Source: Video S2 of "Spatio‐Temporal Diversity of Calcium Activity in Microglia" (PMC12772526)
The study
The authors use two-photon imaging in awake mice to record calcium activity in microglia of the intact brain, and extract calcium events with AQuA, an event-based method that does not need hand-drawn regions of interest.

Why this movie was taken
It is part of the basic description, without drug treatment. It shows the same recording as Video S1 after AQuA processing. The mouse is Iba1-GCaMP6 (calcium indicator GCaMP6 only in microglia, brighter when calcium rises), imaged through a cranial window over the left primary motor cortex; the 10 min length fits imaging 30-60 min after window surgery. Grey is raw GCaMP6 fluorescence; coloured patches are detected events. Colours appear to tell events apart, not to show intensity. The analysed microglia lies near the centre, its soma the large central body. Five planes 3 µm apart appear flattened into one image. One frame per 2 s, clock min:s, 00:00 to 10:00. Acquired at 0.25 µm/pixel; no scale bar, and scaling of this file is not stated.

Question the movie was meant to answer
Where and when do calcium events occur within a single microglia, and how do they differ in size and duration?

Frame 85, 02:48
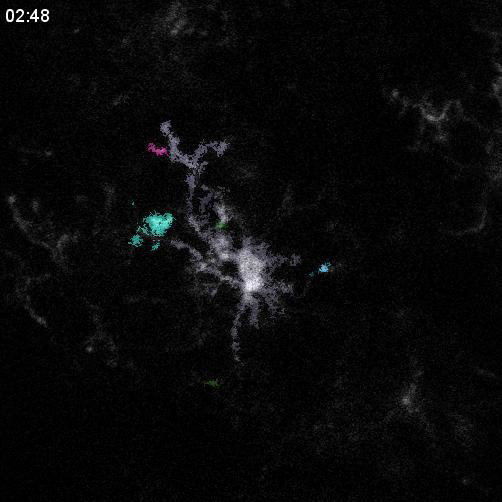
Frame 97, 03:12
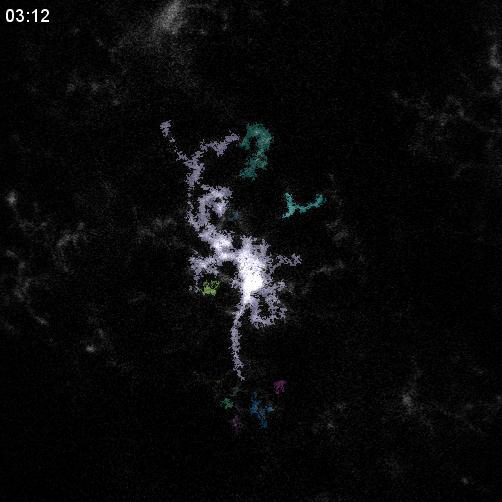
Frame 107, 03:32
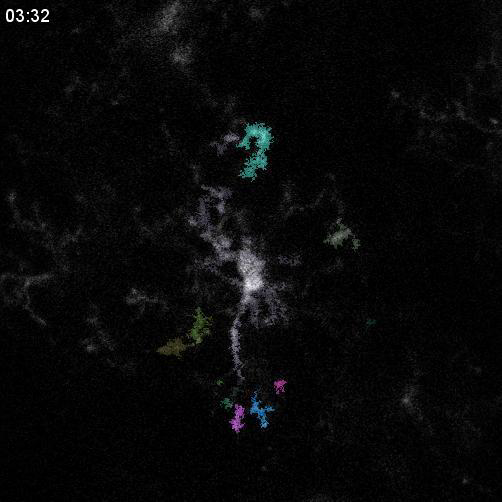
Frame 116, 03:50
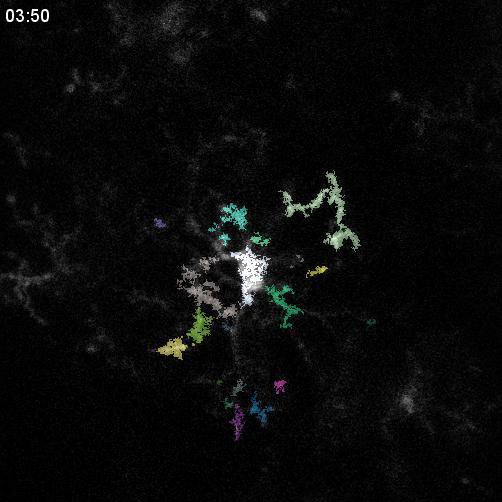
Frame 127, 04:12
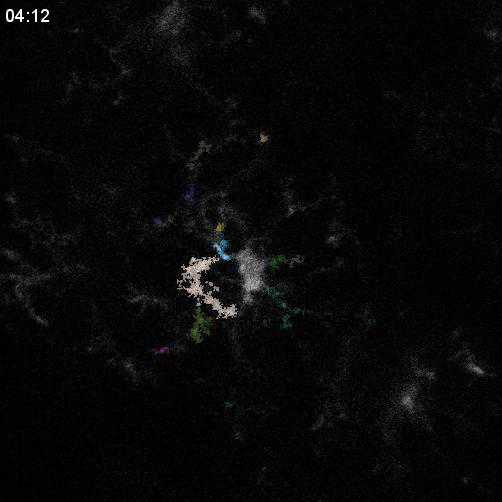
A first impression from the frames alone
The same limb carries calcium inward in one event and outward in another. Seen: at 02:22-02:48 the order is tip, stem, branch base, soma. At 08:20-09:16 it is soma, branch base, middle of the limb, then a spot and the process beyond. Each order takes tens of seconds, longer than the 2 s sampling. Known: calcium-induced IP3-receptor release can travel either way in a branched cell. Inference: the limb may both report to the soma and receive from it. Successive local triggers could imitate spread, and flattened planes may hide the path.

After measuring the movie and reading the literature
Calcium runs both ways along one microglial process
In one microglia of an awake mouse, one of five calcium rises in the cell body spread outward along a branch, but the claimed earlier inward wave looks like several separate starts, and the paper already shows inward and outward events in a neighbouring branch that appears to belong to this same cell.

What failed first: the claimed inward wave at 02:22-02:48 did not hold up, soma-led outward spread occurs after only 1 of 5 soma peaks, and no second cell or single-plane recording was available to test either.

A microglial branch could carry calcium to the cell body, away from it, or do both. I checked the order in Video S1, the uncoloured version of this recording, because coloured patches can fuse separate sites.

The outward event is real. From about 08:20 the soma rises, then the limb base (half-rise frame 259), stem (260-264) and tip (277). Order follows distance at every threshold from 0.2 to 0.7 (rho 0.96-0.98), and a reversed trace reads as inward, so the measure detects both. The two overlapping strands, which Fig. S5 places at different depths, both give it. Yet 21-30 um lights together, and the arc branch starts before the strand beside it, so beyond 30 um this may be a relay. The other four soma peaks do not produce it.

The inward event does not hold as described. Mid-limb rises first at about 01:58, before the reader's window; the distal arbor follows near 02:24 and the soma near 02:46, and 26-30 um, which such a wave must cross, fills last in both strands. One test goes against me: half-rise along the shallow strand trends inward (rho -0.51, p=0.025), but not at 30% threshold or within the event AQuA drew. A short step from base to soma is inward.

A better inward example lies elsewhere in the limb. At about 06:46 calcium starts in the arc branch and reaches the lower strand some 30 s later (rho -0.86, -0.83), without entering the soma and with a dim gap between. So this one limb does show both directions, through a different event.

The paper already has the point. Figure 2A shows Toward and Away events in one process; by eye they are frames 107-116 and 168-174 of this movie, in the upper-right limb, and my onsets agree. Figures 3A,B and S5 use this cell and limb for pauses at branch points. Figure S3J shows mixed directions in one process in chronic windows. Across 18 cells it counts 79 Toward, 111 Away and 158 nonDir. Only the soma-led outward event is unplotted.

Seen: onset order in one cell. Inferred: several trigger sites, with the first to fire setting direction. Untested: cause, mechanism, and any reporting to the soma. Faster single-plane imaging with local stimulation at tip or soma would decide.

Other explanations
1. Single inward tip-to-soma wave at 02:22-02:48 (about 15%). For: distal arbor rises before soma; the lilac AQuA patch grows from the arbor to the soma; shallow strand rho -0.51 at half-rise. Against: mid-stem precedes the tip by about 13 frames; 26-30 um fills after the soma in both strands; trend lost at 30% threshold and within the lilac window.
2. Sequential local triggers, for example an extracellular signal, imitating outward spread (about 20% for 0-30 um, about 50% beyond). For: the arc lights at 261-264 before the strand leading to it, other limbs rise in the same window. Against: graded delays from the soma in 3 limbs. Untested directly.
3. Dim thin processes crossing threshold late (about 5%). Against: normalised to own peak, order unchanged at thresholds 0.2-0.7; in the early event the dim tip leads the soma.
4. Drift, saturation, display scaling (about 3%). In-plane tests negative; slow axial motion not excluded.
5. Overlap of strands at different depths in the flattened image (contributes; share unknown). Fig. S5 shows two strands, the shallow one leading to the arc and the deep one to the tip; both were traced separately.

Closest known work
PMC12772526 (source, opened): nearest. Same finding, apparently in the same cell; differs by limb and by leaving soma-entering events out of direction analysis. Left as new: one soma-led outward event in one limb.
PMC7402678 (Umpierre 2020, opened by keyword): spreading calcium waves after status epilepticus, synchrony of soma and processes; the passages read do not compare direction in one process.
PMC4424843 (Pozner 2015, opened by keyword): synchronized waves between microglia after LPS or bicuculline.
PMC10791787 (opened by keyword): slice transients, about 5 times commoner in processes than somata (abstract); no passage on spread found.
PMC11089000 (opened by keyword): astrocytes; conditional propagation from processes to soma, other cell type.

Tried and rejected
First registration test locked to the compression grid; redone with a 3 px control shift. Limiting the early event to frames after 70, or to the lilac event, gave no tip-to-soma order. Tracing the shallow strand gave one significant inward value (-0.51, p=0.025) that does not survive the other threshold or window. The 07:00 event as seen on the deep strand alone was threshold-dependent (-0.64 n.s., -0.86); from the arc along the shallow strand it is inward at both thresholds. Soma-led outward spread as a rule in this limb: rejected, 1 of 5. IP3-receptor or ATP mechanism cannot be tested in these files.

